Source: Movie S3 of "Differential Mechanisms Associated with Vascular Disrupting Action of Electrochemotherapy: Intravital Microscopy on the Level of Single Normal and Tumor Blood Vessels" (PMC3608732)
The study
The authors grow human HT-29 colorectal carcinoma tumours in a dorsal skin window chamber in living, anaesthetised SCID mice. They film blood vessels in and around the tumour after electric pulses alone (electropermeabilization, EP) or pulses combined with the drug bleomycin.

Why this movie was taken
It shows a tumour given pulses alone, without bleomycin (8 square-wave pulses, 1300 V/cm, 100 µs each, 1 Hz). A 70-kDa fluorescein-labelled dextran was injected into the retro-orbital plexus 1 min after the pulses. The grey-scale signal is this dextran: vessels that it reaches become bright and are counted as perfused; signal outside vessels indicates leakage. Single-panel fluorescence stereomicroscopy at 80× magnification. The printed clock runs from 20 s to 58 min and is stated to be relative to EP, although the first label is earlier than the stated injection time, so the zero point is uncertain. According to the methods, images were taken every 20 s for 2 min, then every 2 min, so frames are not evenly spaced. The tumour edge is not marked. Scale bar 500 µm.

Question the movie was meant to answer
After electric pulses, does the injected dextran appear in the tumour blood vessels, and if so when, where and in how many of them?

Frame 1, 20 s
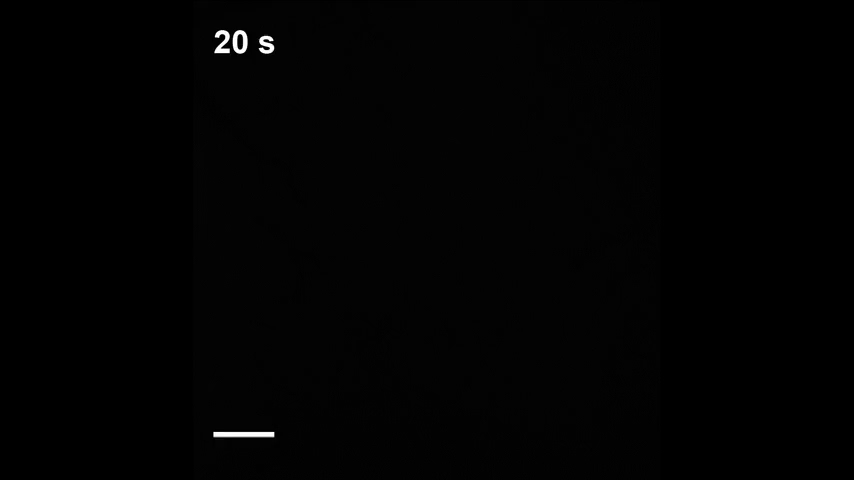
The system is a human HT-29 colorectal tumour fed by mouse vessels, growing in the thin skin of a window chamber. Arterioles, wrapped in contractile smooth muscle, set how much blood enters; capillaries and the tumour's own irregular vessels carry it past the cancer cells, and venules drain it. Endothelial cells line them all, and their junctions largely hold back a molecule as big as 70-kDa dextran, although tumour endothelium is typically leakier than that of normal skin. Dextran in the plasma therefore reports which vessels receive blood, and later which ones leak.

In other work, pulses make arterioles constrict at once in mouse skin, and endothelial cells round up and red cells stack within the vessels by 1 h (PMC3464392); both could block flow. The experiment asks whether, and how soon, blood gets through again in tumour and surrounding vessels.

At 20 s no vessel carries detectable dextran, and none has leaked into the tissue. This darkness cannot yet be read as a flow block: if the clock starts at the pulses, the tracer has not been injected; if it starts near injection, delayed arrival or constricted feeding arterioles could explain it. Some larger channels are just discernible as lines darker than the faint tissue background, probably because red cells in them absorb light; the rest of the vascular bed is invisible without tracer.

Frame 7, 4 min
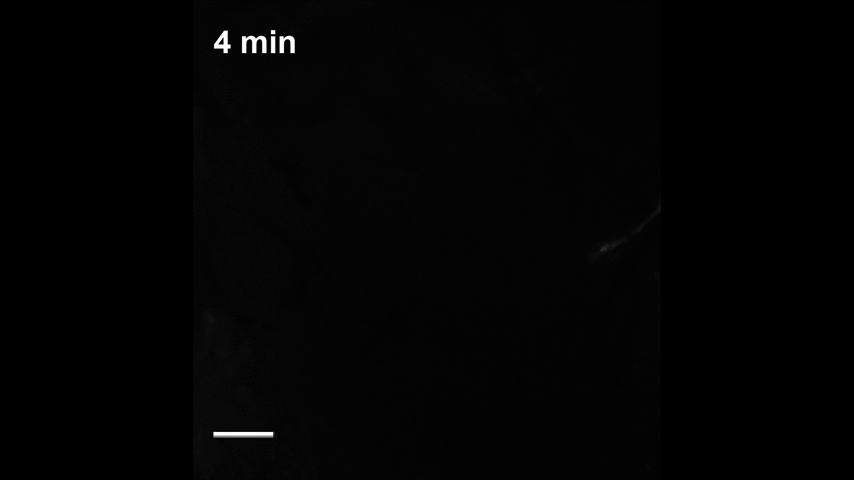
Dextran-carrying plasma is arriving at the edges of the field, while most of the vascular bed still receives none. The first trace appears by 100 s, as a very faint, branching patch at one margin that is still there at 2 min. If the clock starts at the pulses, that is about 40 s after injection. By 4 min a second faint, granular area glows further along that margin, and on the opposite side a single thin vessel, dark at 2 min, has filled along roughly 0.7 mm, fading out at its inner end.

Tracer is therefore circulating, so its absence elsewhere looks more like impaired inflow than a late injection. In an unpulsed tumour of the same study, vessels across the whole field are already filled 20 s after injection. Upstream arterioles probably remain constricted, perhaps with swollen endothelium narrowing the channels, although sparse vessels or faint signal could contribute. The fading end may be a slow tracer front, a narrowed lumen or a vessel diving deeper; flow direction is unresolved.

The early patch is too faint and diffuse to show whether its tracer lies in small vessels or has leaked.

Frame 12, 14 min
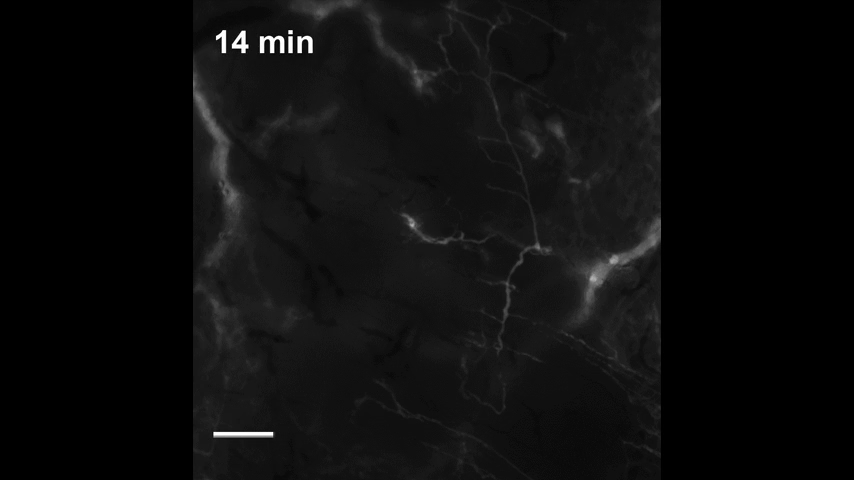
Blood flow is returning, spreading inward from the margin and then through a branching network. By 6 min the first vessel had passed tracer to a junction feeding three thin branches, which settles the earlier question of direction: it supplies the field and is probably an arteriole. By 12 min finer side branches carry dextran too, probably as arterioles partly relax; in pulsed mouse skin they stayed narrower than normal for at least 30 min (PMC3464392). The return is uneven. At 8 min the first vessel and junction dim while the lower branch brightens and sprouts filled twigs, and at 10 min the filled vessels dim together as dark channels sharpen. A shifting focal plane fits this; faltering inflow remains possible.

Wide, soft-edged vessels fill later. One lies along the original thin vessel, and others on the opposite side brighten mainly between 12 and 14 min. Their width and lateness suggest draining venules, although dilation or leaking dextran could contribute. A short winding vessel fills at 12 min but is largely dark again at 14 min, while neighbouring branches stay bright, suggesting intermittent flow.

Recovery is patchy: between these regions, dark branching lines, faintly visible before tracer arrived, remain unfilled, perhaps vessels holding stagnant, light-absorbing red cells. Without a marked edge, I cannot assign them to the tumour.

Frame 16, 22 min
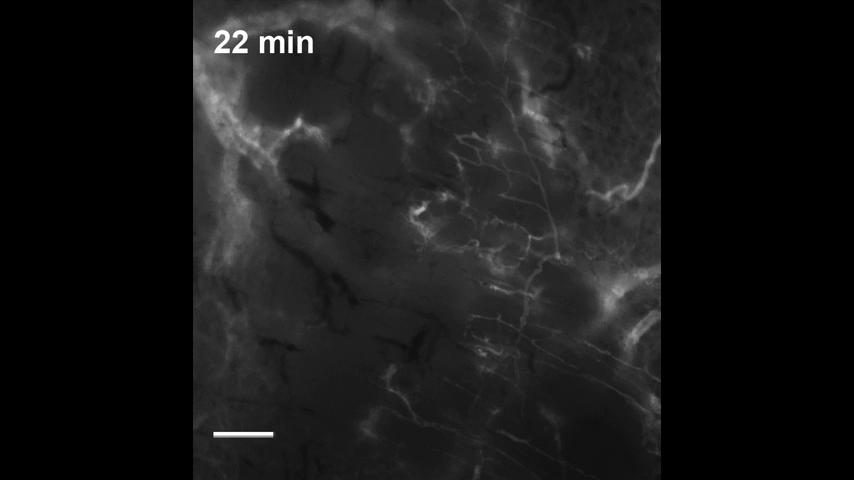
Reperfusion is now reaching the exchange vessels, while the centre stays closed. From the recovering arteriole, side branches lengthen and join into fine loops that look like capillaries. On the same side, a second wide vessel has filled by 16 min. The winding vessel that filled briefly at 12 min is dark at 16 min, then refills by 18 min along a longer, sharp-edged course out to the margin and stays filled. The thin arteriolar branches keep their contrast meanwhile, so its flow probably stopped and restarted.

Along the opposite margin, one channel that ran dark beside the wide vessel fills between 16 and 18 min, supporting the idea that dark lines are vessels with stalled, light-absorbing red cells. By 20 min it shows two bright borders around a dimmer core: perhaps dextran along the wall or paired small vessels.

The wide vessels there lose their crisp edges as haze steadily spreads around them. Dextran is probably crossing permeabilized endothelium now that flow delivers it, though out-of-focus filling contributes.

Central branching lines stay dark, standing out against brighter surroundings. This suggests persistent local obstruction or too little driving pressure, rather than missing circulating tracer.

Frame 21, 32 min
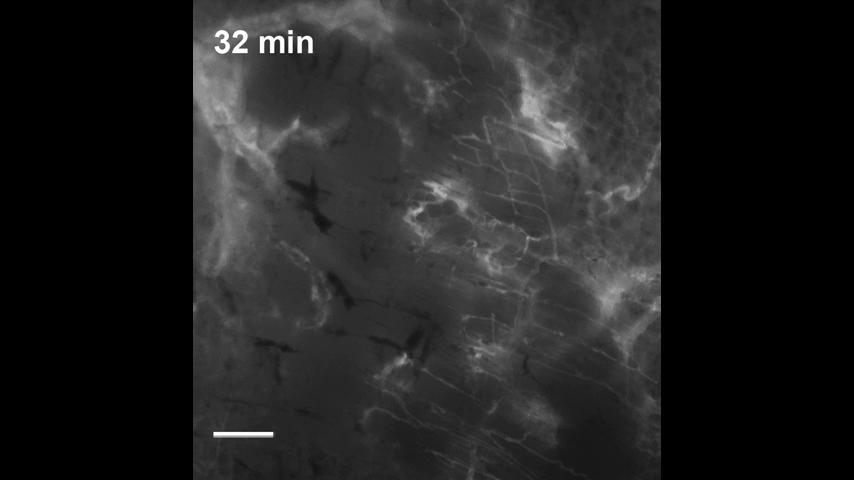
Reperfusion now breaks into the closed centre, while escaped dextran increasingly blurs the vessels already open. One central dark branching channel gains tracer near its lower end by 30 min, and by 32 min patchy signal extends up its former course. This again supports stalled red cells being displaced by flow. The neighbouring dark channels stay unfilled, so each probably reopens only when its own resistance falls or an adjoining path restores pressure.

Beside the arteriole, a new loop fills by 28 min, and fine parallel capillaries with cross-links become continuous. This ladder pattern is typical of capillaries along skin-muscle fibres, suggesting host tissue rather than tumour.

Haze spreads beside the wide vessel near the arteriole and at new sites, while the arteriole loses contrast after 26 min. Rounded dark bodies, probably fat cells, stand out against brighter surroundings. Leakage into the interstitium fits this best, with defocus contributing; the movie cannot separate pulse-induced permeability from the tissue's baseline leakiness.

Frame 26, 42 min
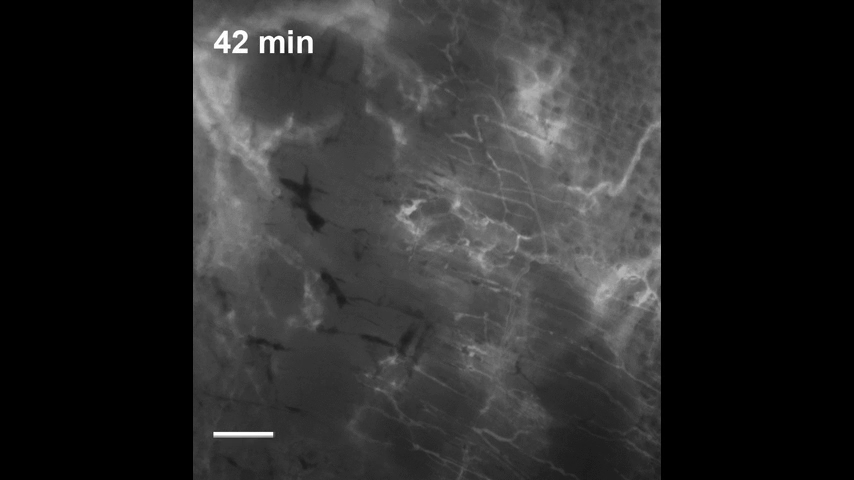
Flow is consolidating in tissue that had already reopened, and leakage is now outpacing recruitment of new vessels. The winding vessel among the rounded cells, interrupted along its outer stretch by dark beads at 32 min, becomes a smooth, continuous channel by 36 to 38 min, and its inner end now reaches toward the fine parallel capillaries. The beads were probably clumps of red cells that returning flow cleared. The vessel stays about 55 µm wide, so this is smoother filling rather than dilation. It may be a venule collecting from the capillaries, but its flow direction is unresolved.

Around it, dextran builds up between the rounded cells, outlining them as a honeycomb that fits fat lobules. The arteriole and bright patch nearby lose contrast as the surrounding tissue brightens, suggesting tracer crosses the endothelium faster than tissue clears it; blur contributes.

In the centre, most dark branching channels remain unfilled. The one that gained tracer by 32 min keeps it: its lower part is still bright and patchy, and its upper course persists as a pale, double-edged band. Tracer has entered for good, but the movie does not show whether plasma is moving or has leaked along the wall. A short segment farther toward the upper margin brightens, showing that recovery continues, but slowly and locally.

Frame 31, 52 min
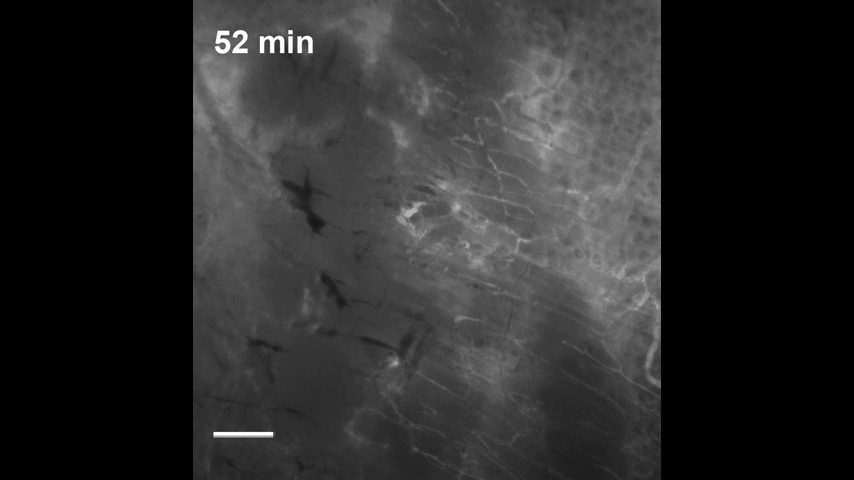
Flow through the reopened vessels is now fluctuating, while rising tissue dextran lowers the contrast of the rest. The winding channel in the fat fades between 48 and 52 min although the fat cells around it stay sharply outlined, so defocus alone is unlikely; its plasma flow has probably faltered or red cells have filled it. In the same interval a broad, curved vessel at the fat-side margin, barely visible at 50 min, fills brightly at 52 min while thin capillaries beside it look unchanged. Late filling is the likeliest reading, perhaps as flow is redistributed between paths.

The wide vessels on the opposite margin dissolve into haze, with a darker band left along one course. The double-bordered vessel leaving the arteriole's junction also becomes a dark line by 50 min. Light-absorbing red cells may stand out there against loaded interstitium, or flow may have stalled again; a small focus change could also reverse such a faint contrast. A dark line this late therefore need not mean an unperfused vessel.

The central dark branches remain unchanged, so they are probably packed with stagnant red cells or are small bleeds; both are seen in pulsed skin (PMC3464392).

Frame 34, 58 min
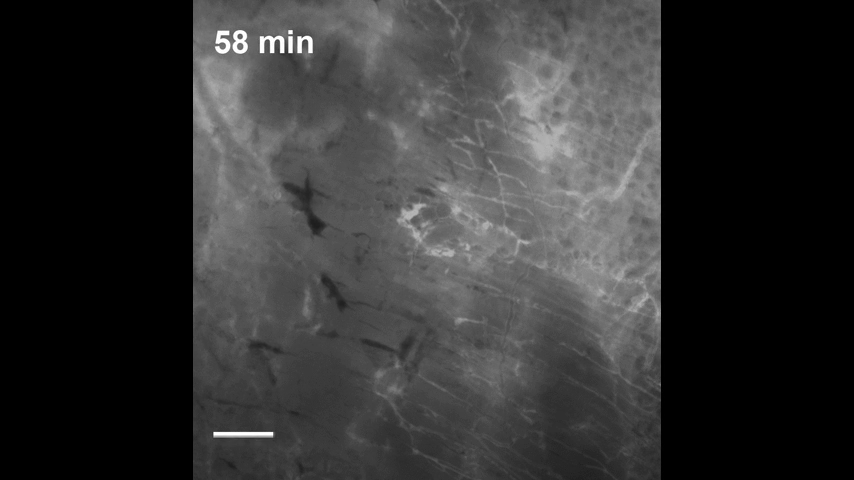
Blood plasma still carries enough dextran to light vessels at nearly an hour, while the blocked centre has not reopened. The winding channel in the fat refills from 54 min in separate segments, and by 58 min is again nearly continuous toward the fine capillaries. The fat cells beside it are equally sharp throughout, so slugs of plasma displacing red cells fit better than shifting focus. The curved marginal vessel stays bright through 54 min and dims by 56 to 58 min, so it filled late but only for a few minutes. Similar swings in red-cell flow, lasting minutes and often reversing, occur in unpulsed mouse tumours (PMC2033835), so they need not be an after-effect of the pulses.

Thin capillaries near the upper margin also become traceable by 58 min. A diffuse patch in the fat broadens, consistent with continuing leakage. The double-bordered vessel shows its bright borders again at 54 min and is a dark line once more at 58 min. That reversal argues against steady plasma dilution; changing red-cell content or a slight change of focal plane could cause it.

The central dark branches are unchanged. Perfusion has therefore returned slowly and incompletely, most clearly in probable host skin, muscle and fat; without a marked edge, tumour recovery cannot be counted.

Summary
Arterioles control blood entry, capillaries exchange material with tissue, and venules drain it; intact endothelium largely retains 70-kDa dextran. Here, blood returned slowly and unevenly after the pulses. Through 2 min the only tracer was a very faint patch at one margin, from 100 s. One thin vessel, probably an arteriole, had filled by 4 min and fed a junction by 6 min. Side branches and wide, probably venular, vessels followed by 12–14 min, then capillary loops and ladders by about 20–32 min. Partly relaxing arteriolar smooth muscle probably restored inflow, but the movie shows neither vessel tone nor pressure.

As flow delivered dextran, haze grew around wide vessels from about 20 min and outlined probable fat cells by 42 min, consistent with leakage across endothelium, although out-of-focus signal contributes. One central channel gained tracer at 30–32 min and stayed patchy; neighbouring dark branches stayed unchanged to 58 min. A winding vessel in the fat filled at 12 min, emptied, refilled by 18 min, faded by 52 min and returned by 58 min while its surroundings stayed sharp, so flow there was probably intermittent.

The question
The movie answers partly. Dextran does appear: a faint marginal patch at 100 s, one clear vessel at 4 min, a branching network at 14 min, and much wider filling by 32–42 min. Filling is clearest in probable host muscle and fat; the central dark branches remain unfilled at 58 min. The number of perfused tumour vessels cannot be given, because the tumour edge is unmarked, no pre-pulse map shows all vessels, and late haze hides outlines. Timing carries about a minute's uncertainty from the clock's zero, plus the 2-min sampling. In the study's unpulsed tumour (another animal, Movie S1), vessels are filled 20 s after injection, which supports a delay caused by the pulses. Its vessels also lose contrast to haze over the hour, so leakage here cannot be credited to the pulses alone.

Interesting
1. Central dark branches are faintly visible before tracer arrives and keep their shape to 58 min. They could be vessels packed with stalled red cells, clots or small bleeds; stacked and escaped red cells are reported in pulsed skin (PMC3464392). I am confident they persist, but unsure of their identity. Labelled red cells and platelets, brightfield imaging and later histology would distinguish these.

2. The vessel leaving the arteriole's junction changes from filled (14 min) to double-bordered (by 30–32 min) to a dark line (50–52 min), shows borders again at 54 min, and is dark at 58 min. Red cells may fill the lumen while dextran collects in its wall, but such reversals could also come from small focus shifts. Confidence is moderate for the change, low for the cause. Confocal sections with an endothelial label and red-cell tracking would test it.

3. Compact patches beside the capillary loops stay bright and sharp at 58 min while nearby vessels blur. Dextran may be trapped around leaky vessels or taken up by phagocytes. Confidence is low. Macrophage labelling, a second, later-injected dextran and unpulsed controls could separate retention, uptake and continuing leakage.

